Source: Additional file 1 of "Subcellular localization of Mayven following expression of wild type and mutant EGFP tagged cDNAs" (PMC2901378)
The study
The authors express EGFP-tagged Mayven, an actin-binding protein of the BTB-BACK-Kelch family, and mutant versions of it in cultured neural cells. They examine where the protein goes in the cell and how this relates to the cytoskeleton and to process extension.

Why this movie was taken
It is the control for the time-lapse recordings of wild-type and mutant Mayven. The cells are O2A-cmyc, a rat optic nerve oligodendrocyte precursor line immortalised with c-myc, transiently transfected with the empty vector pEGFP-N1, so they make EGFP not fused to Mayven. The single greyscale panel shows fluorescence; brightness reports EGFP. Cells were on poly-L-lysine-treated glass-well dishes, filmed on a Nikon TE2000 with perfect focus. The paper says images were collected every 3 min for 18 h, but also that the recordings are selected images 5 min apart; the interval between these 19 frames is therefore unsure. No clock or scale bar is visible in the frames supplied.

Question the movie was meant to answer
Where is untagged EGFP found in these cells, and does its distribution change as the cells and their processes move?

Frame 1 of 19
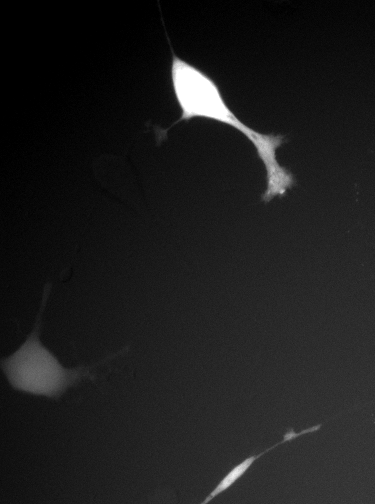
These are oligodendrocyte precursors, migratory glia that explore their surroundings with a few processes. In such cells microtubules generally support the process shaft, while actin assembly pushes out lamellipodia and filopodia at the tip and myosin contraction helps pull the rest along. Mayven binds actin, so this control asks what EGFP does without it. Free EGFP, about 27 kDa, has no known cytoskeletal partner; it diffuses through cytosol and passively enters the nucleus, so within one cell its brightness should mostly follow the depth of accessible cytoplasm.

The brightest cell is polarised: its thick process widens into two ragged-edged expansions, a side branch and a growth-cone-like tip, while a thinner process ends in a small, faint fan and a fine one leaves the opposite side of the soma. EGFP fills all of them, dimming where the cell is thin. Its soma is saturated, so the nucleus cannot be judged. Small dark gaps in the thick process are probably organelles or vacuoles excluding EGFP; the bright spot at its tip could be a thick ruffle or an aggregate. A dimmer, multipolar cell probably received less plasmid. A third, spindle-shaped labelled body is under a third as wide as the brightest soma, so it may be a swelling on a process rather than a cell body. An unlabelled neighbour, visible only as a faint outline, sends a thin process toward the brightest cell's faint fan. The ragged tips suggest active exploration, but one frame cannot show movement.

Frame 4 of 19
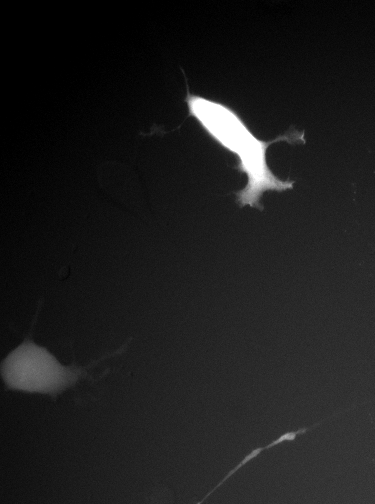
The brightest cell is migrating by drawing its body into its leading process. Its rear advances and its thick shaft fills with soma, while the front gains little ground, so the cell shortens between them. This suggests that tip adhesions hold while actomyosin, probably with microtubule motors, moves the cell body forward; the saturated soma hides the nucleus. The opposite process shortens as a swelling nears the soma, consistent with retraction returning cytoplasm.

Meanwhile the front keeps exploring: its side branch extends into a stalk with a ruffled fan, and the main tip splits into two lobes. The bright spot shifts between lobes and then fades, favouring a transient ruffle of thick cytoplasm over an aggregate. EGFP thus follows moving cell volume, with no sign of stable enrichment at the tips.

The spindle-shaped body slides along its axis out of view, and smaller swellings follow along the thin process behind it. This could be a narrow cell body leaving or cytoplasm draining down a retracting process toward a soma outside the field. The multipolar cell stays nearly in place while one process thins and shortens.

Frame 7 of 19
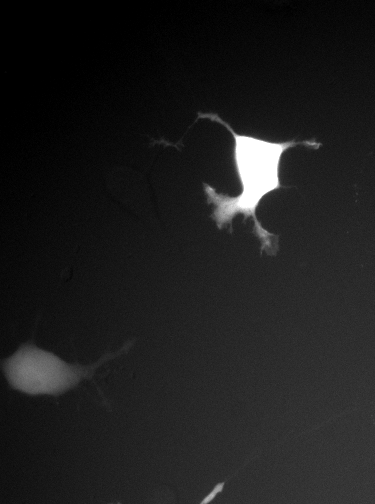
The brightest cell finishes pulling its body forward and lets its rear thin into a tail. The soma shortens into a compact polygon, and in the last step its trailing end abruptly narrows to a thin, kinked process. The small fan beyond it stays nearly in place while the soma leaves. It may be held by the substrate, or by the unlabelled neighbour, whose thin process runs up to this fan. Smooth concave edges between the processes suggest a cortex under tension, anchored at each protrusion.

The front explores by trial and error. The two-lobed tip is remodelled into a broad, ragged fan and a separate stalk with its own fan, which gains ground, while the former side lobe shrinks to a filament. The side branch spreads, then collapses to a narrow strand. Its bright tip probably reflects folded, thicker cytoplasm, so EGFP still appears to follow volume.

The trailing swellings of the spindle-shaped process merge and travel in the same direction as the body that left, leaving a barely visible strand, consistent with retraction. The multipolar cell loses most of its upper process, pushes out a fine lower one and barely moves. Its total EGFP signal is already about 40% above the first frame, which suggests continuing EGFP production.

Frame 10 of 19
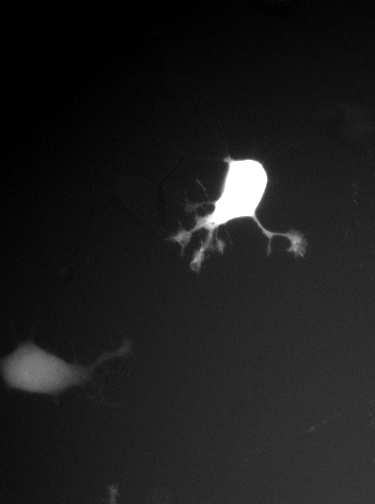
The brightest cell now releases its rear and rebuilds its front. The side branch goes first, and then the kinked tail loses its distal fan as a swelling gathers near the soma and merges into a stub. Barely visible strands remain behind the rounded rear. These are probably retraction fibres, still attached after contraction has emptied the processes. One strand meets the unlabelled neighbour's thin process at a Y-shaped junction. The neighbour has begun to shift toward the brightest cell, so it may be tethered or following.

At the front, the broad fan splits into fingers, spreads again as a ragged sheet, and then resolves into several branches with small fans. The neighbouring stalk shortens as the soma catches up, then regrows as a longer, forked process directed outward. This fits local cycles of actin protrusion and withdrawal, with probable microtubule support in shafts that persist. Bright tip spots appear and vanish within one interval, again favouring folded cytoplasm over stable EGFP binding.

The spindle process's trailing swelling leaves view, but a faint strand with a stationary bead persists, probably membrane still adhering. The multipolar cell stays put and remodels its lower fine process into a fainter, bent strand. Elsewhere, a process with a small growth-cone-like tip enters view, from a cell whose identity is unknown.

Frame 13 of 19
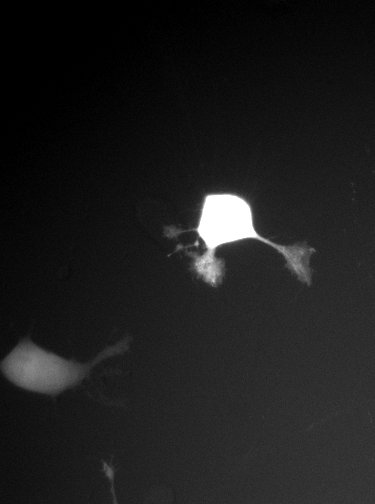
The brightest cell is consolidating its front, replacing many small branches with two broad fans while its soma advances by about three-quarters of its own width. In the main cluster, fingers merge into ragged sheets and small loops, then into one rounded, ruffled fan; a few fine side branches remain. In the outward process, the inner fork is lost and a bulb-tipped filament reaches forward from the fan. A sheet then fills the same region and broadens into a wide triangular lamella. Branched actin assembly by Arp2/3 probably drives this spreading; in other oligodendrocyte precursors Arp2/3 lies in the lamellipodia and its loss slows migration (PMC4404621). The smooth arc between the two fans persists, consistent with tension between adherent sites. The rear stub is absorbed, but a spray of very faint, fine strands still trails from the rear, probably retraction fibres.

EGFP is mottled in the ruffled fan and dimmer in the flatter lamella, again as expected from thickness. The unlabelled neighbour moves closer, and a fine side branch now reaches its outline.

The multipolar cell barely moves but extends two fine, faint branches beside its main process. The bead on the spindle process's strand fades. The unidentified process lengthens, and its growth-cone-like tip splays into a small fan with filopodia.

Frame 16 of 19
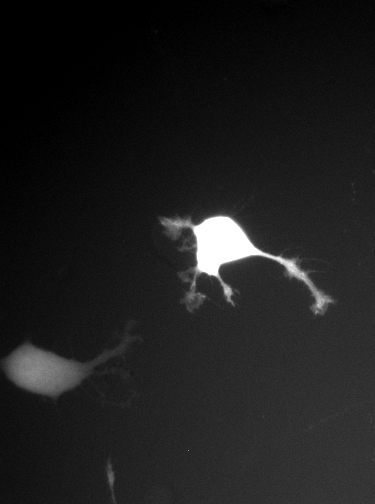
The brightest cell pours cytoplasm into one of its two fans and turns the other into a longer process. The ruffled fan first fills until its EGFP signal saturates, then becomes a broad stub continuous with the soma. As the soma moves into that space, only two slender, small-tipped branches remain ahead of it. Rear contraction could drive this flow, and the rear does advance and round up, still trailing faint strands. EGFP brightens and dims there too quickly for new synthesis to be likely, consistent with moving volume rather than binding.

The outward lamella narrows into a shaft whose growth-cone-like tip moves farther out, while a swelling with fine filopodia forms midway. Lateral actin withdrawal around a microtubule-supported core would explain this. The side process opposite thickens and spreads across the outline of the unlabelled neighbour, so the cell may be exploring that neighbour's surface.

The multipolar cell stays put, but its main process forks at the tip and its fine lower branches lengthen and curve. The unidentified process loses its splayed tip and tapers, suggesting a pause or growth-cone collapse. The bead on the old strand brightens again at the same place and then dims, so it had not been lost.

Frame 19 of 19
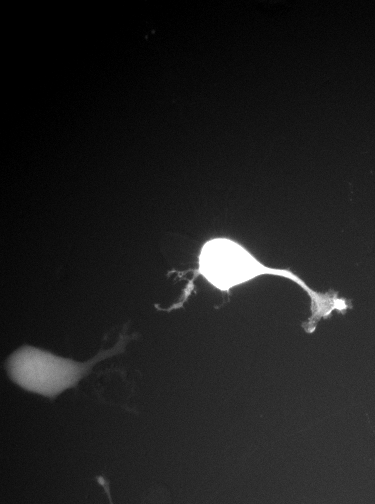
The brightest cell is becoming more strongly polarised toward its outward process. The process that lay across the unlabelled neighbour thins to a filament and nearly vanishes, while the neighbour ends beside the soma. A short branch briefly swells before the soma absorbs its base, leaving fine strands. One other branch survives, losing its fan and becoming a longer, beaded, curved process. The soma rounds behind, with faint strands still radiating from its rear, and tapers into the dominant shaft, consistent with rear contraction driving cytoplasm forward.

The shaft's midway swelling and filopodia disappear as it smooths and thickens. Its tip spreads into a ragged fan, then gathers into two lobes, one saturated with EGFP. An earlier tip spot faded as the fan spread, so folding or thickening remains likely, but the movie ends before this spot's persistence can be tested. Free EGFP can therefore make tips bright without Mayven; brightness alone would not prove Mayven enrichment.

The multipolar cell rounds its far end and keeps its fine branches. Its total EGFP signal is now about 1.9 times that of the first frame. Thickening alone would mostly redistribute this signal, so continuing EGFP production is probable. The unidentified process pulls back to a bulb, briefly splays again and rounds once more, so its growth cone is stalled rather than steadily retracting.

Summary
These oligodendrocyte precursors explore by extending and withdrawing processes. In migration of this kind, actin assembly probably drives the tips, microtubules support lasting shafts, and contraction moves the soma. The frame interval is uncertain; at 3 to 5 min, the movie would span about 54 to 90 min.

The brightest cell starts with one thick leading process (frame 1) and draws its soma into it by frame 7, leaving a kinked tail. By frame 10 the rear has rounded, with faint strands behind it that persist to the end, and the front has several small-fanned branches. These widen into two main fans by frame 13. One fan then fills and is absorbed as the soma advances, while the other becomes a longer process (frame 16). By frame 19 the cell is rounded behind and tapers into that process, which ends in a lobed, bright tip.

An unlabelled neighbour, linked by a thin process to the brightest cell's trailing fan, shifts after it and ends beside it. The spindle-shaped body leaves early (by frame 4) and may be a swelling on a process rather than a soma. The multipolar cell stays nearly in place, losing its upper process while its main process forks and fine branches grow.

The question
The movie answers this partly. EGFP fills soma, shafts, fans and fine branches (frames 1, 7, 10, 16 and 19). Its distribution changes as cytoplasm moves: thin sheets are dim, and swellings or folded tips are bright. Tip spots before the last frames were transient, so I see no stable enrichment at tips or along fibres; the frame 19 spot could not be followed. Small saturated patches away from the soma occur in only five of 19 frames. In the study's Mayven-EGFP movie such patches, mostly at process tips, are present in every frame, although expression level and exposure may differ.

The brightest soma is saturated throughout, hiding its nucleus. The multipolar soma is brightest near its centre, without a dark nuclear gap, whereas the Mayven-EGFP cell shows a clear dark nucleus. This supports nuclear entry of free EGFP but does not prove it. No volume, actin or nuclear marker is shown, so the link to thickness remains an inference. Amount changes as well as distribution: the multipolar cell's total signal rises about 1.9-fold while the field corners stay level, probably through continuing EGFP production.

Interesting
1. Competing fronts may decide direction. The brightest cell first feeds its branched cluster, then becomes polarised toward the outward process (frames 10 to 19). The sequence is clear, but competition is a guess from one cell. Imaging Rac activity and microtubules, then locally activating Rac or cutting one branch, would test it.

2. Contact may couple neighbours. The unlabelled cell's process meets the brightest cell's tail fan (frames 1 to 10), and its body then closes on the moving soma (frames 10 to 19). The approach is clear; whether it is pulled, follows a cue or moves independently is unknown. Cutting the link, or labelling both cells and adhesion proteins, would separate these.

3. Motile and stationary precursors coexist. The multipolar cell barely translocates yet keeps branching. It could differ in adhesion, differentiation or health; confidence is low. Tracking many cells, then staining for A2B5, NG2 and O4 and comparing speed with EGFP level, would help.

4. Retracting processes may leave membrane behind. The spindle process leaves a strand with a bead that fades by frame 12, brightens again at the same place in frame 15 and then fades, so fading alone does not mean loss. Migrasomes form by local swelling of retraction fibres (PMC9950420), but an ordinary varicosity or a focus change is as likely. Membrane dye, tetraspanin-4 labelling and electron microscopy could distinguish them.

